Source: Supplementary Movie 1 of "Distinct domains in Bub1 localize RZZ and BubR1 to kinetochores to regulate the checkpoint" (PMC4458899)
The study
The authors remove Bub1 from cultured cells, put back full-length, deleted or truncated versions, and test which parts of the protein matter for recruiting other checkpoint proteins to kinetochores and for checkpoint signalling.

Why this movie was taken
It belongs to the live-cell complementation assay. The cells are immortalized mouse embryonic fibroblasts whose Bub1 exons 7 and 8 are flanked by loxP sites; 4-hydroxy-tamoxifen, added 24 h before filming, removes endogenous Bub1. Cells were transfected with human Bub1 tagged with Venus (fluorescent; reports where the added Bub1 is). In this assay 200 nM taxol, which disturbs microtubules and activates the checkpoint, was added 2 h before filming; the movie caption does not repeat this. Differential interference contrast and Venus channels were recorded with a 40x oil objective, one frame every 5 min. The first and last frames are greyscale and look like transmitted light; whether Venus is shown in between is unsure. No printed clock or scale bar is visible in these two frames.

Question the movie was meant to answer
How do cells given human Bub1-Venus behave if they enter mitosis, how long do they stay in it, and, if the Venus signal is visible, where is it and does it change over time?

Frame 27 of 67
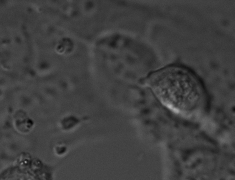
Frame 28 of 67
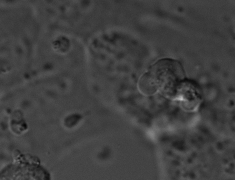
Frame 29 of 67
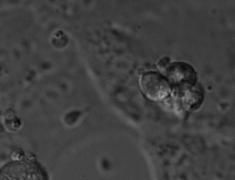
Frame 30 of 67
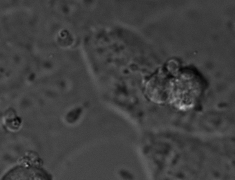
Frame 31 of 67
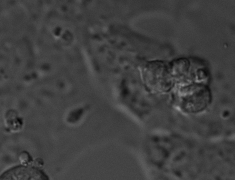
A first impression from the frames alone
Sphere turns into several large lobes and clear blebs without a visible anaphase, then re-adheres. Seen: the cell is round at frame 26, a teardrop at 27, and by 28 has large organelle-poor blebs and a deep indentation. At frame 29 it has three big lobes. The right-hand cleft is lost at 30 and present again at 31, and by 36-38 the cell has sunk into a granular dome. No elongation along one axis and no paired chromosome masses come first. Known: taxol can give multipolar spindles, furrowing that fails, or slippage. Inference: this may be multipolar furrowing with regression, or a contractile crisis during exit with membrane detaching from a weak cortex. A cleft returning in the same place favours a persistent contractile band, but rolling lobes or repeated blebbing at a weak site could look the same. Re-adhesion argues against ordinary apoptosis.

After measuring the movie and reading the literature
Drug-arrested cell bubbles violently, then flattens again
A dividing mouse cell held up by taxol breaks into large lobes and clear bubbles as it leaves mitosis and then settles back onto its neighbours, which the authors themselves say these cells do in taxol and show for what looks like this very cell.

What could not be tested comes first: the film has no marker for chromosomes, spindle poles, the contractile ring or cell death, and no film without taxol is available. The cause of the shape change is therefore not shown here.

The cell is a mouse fibroblast whose own Bub1 has been removed and replaced by the human protein, filmed in taxol. It rounds up, waits, and then leaves mitosis. This is the only exit fully visible in the movie (1 of 1); a second round cell is cut off by the frame edge and a third is still round at the end.

The reported sequence is there. The cell is round at frame 26 (aspect ratio 1.06), stretched at 27 (1.61), two-part with transparent blebs at 28 (1.77; solidity 0.85), three-lobed at 29, and a low dome by 36-38. Two details fail. The cell does elongate along one axis before it lobes, which favours some furrow-like contraction. And the cleft that 'comes back' cannot be shown to be the same one: the right boundary is not visible at 30 and reappears at another tilt while the lobes rearrange. A focus change at 33->34 exaggerates the sinking, but lobes persist at 34-35 and go by 36-38 within one focal series, so the collapse is real.

The best description is blebbing exit from a taxol arrest, without a completed division, followed by re-attachment. Disordered cortical contraction is the likelier mechanism; regressing furrows remain possible and cannot be separated from it in these images.

The paper already says this: taxol makes the cells bleb as they exit, and only those that re-attached were scored. The wild-type row of Fig. 7b appears to be this same cell, its 165 min panel being frame 28. Of the five other cells shown, all five have an irregular exit panel and four are clearly lobed, including one with its own Bub1 and one given no construct. Outside the paper, paclitaxel-treated HCT116 cells were described as passing through a cytokinesis-like state and mostly reorganising into one cell.

A caution: frames 7-28 at 5 min give 105 min, but the figure labels the interval 165 min. Background jumps at 15->16, 18->19 and 19->20 suggest missing frames, though focus or drift could contribute, and my by-eye match is itself about one frame off at 24->28. Take arrest time from the figure, not from this file.

Verdict: a real, mostly well described event, already in the source paper; low interest.

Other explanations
(a) Real bipolar or multipolar furrowing that regresses, as the dominant process, about 30%: for - elongation and constriction at 27-28, three lobes at 29 and 31-33, and a published cytokinesis-like state with paclitaxel; against - rearranging lobes, clear blebs, right boundary not visible at 30. It is a variant inside the main reading; DIC cannot decide it. 
(b) Apoptosis, about 4%: for - blebbing, and the authors mention a few cells that died; against - collapse into a broad low cell by 36-38 and no shrunken remains. No caspase test. 
(c) Detachment or confusion with a neighbour around the refocus, about 4%: for - refocus at 34 and overlapping cells; identity is unsafe after about 42; against - lobes visible on both sides of it (33, 34, 35). 
(d) Effect needing human Bub1-Venus: contradicted by the two rows without a Bub1-Venus construct, with and without 4-OHT, one cell each.

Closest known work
PMC4458899 (source, opened): same assay and apparently the same cell; reports taxol blebbing at exit and re-attachment; does not discuss lobes or furrows. 
PMC5081682 (opened at passages), nearest outside paper: HCT116 in 100 nM paclitaxel; before chromosomes decondense, cells show 'dramatic changes in morphology ... similar to the beginning of cytokinesis', then most reorganise into one cell, some into two or more fragments (three in one example). Same drug and sequence; differs in cell type, H2B marker and much longer arrest. 
PMC4444126 (opened at passages): electric fields; blebbing at expected anaphase attributed to ectopic furrows, with furrow regression to one cell; cites similar blebbing after ECT2, anillin or septin loss. Similar shape, different cause. 
PMC4562906 (opened at passages): slippage with 'vigorous cell movement' giving multinucleate human fibroblasts with activated Ras; no taxol in that result. 
PMC2834648 (opened at passages): slippage giving fragmented nuclei; exit shape not described in them. PMC9520339 (opened): no match for the shape terms. 
Left as new: nothing established; only the unproven possibility that the lobes are regressing multipolar furrows in this cell type.

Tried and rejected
Automatic local-contrast segmentation merged the cell with neighbours and beads and was discarded; shape numbers are hand outlines. Same-site cleft test: lobes move and tilt, no landmark, so not decidable. Nuclear or daughter count after exit: neighbours overlap. Second round cell at the lower-left edge as a repeat: cut off and drifts out of frame. Round cell at 61-67: no exit before the end. Whole-frame registration for missing frames gave uninformative correlations (0.12-0.47); the left-hand background test was used instead, with two best shifts at the edge of its search range (16->17, 17->18). Venus in the movie: every frame is grey with equal channels.

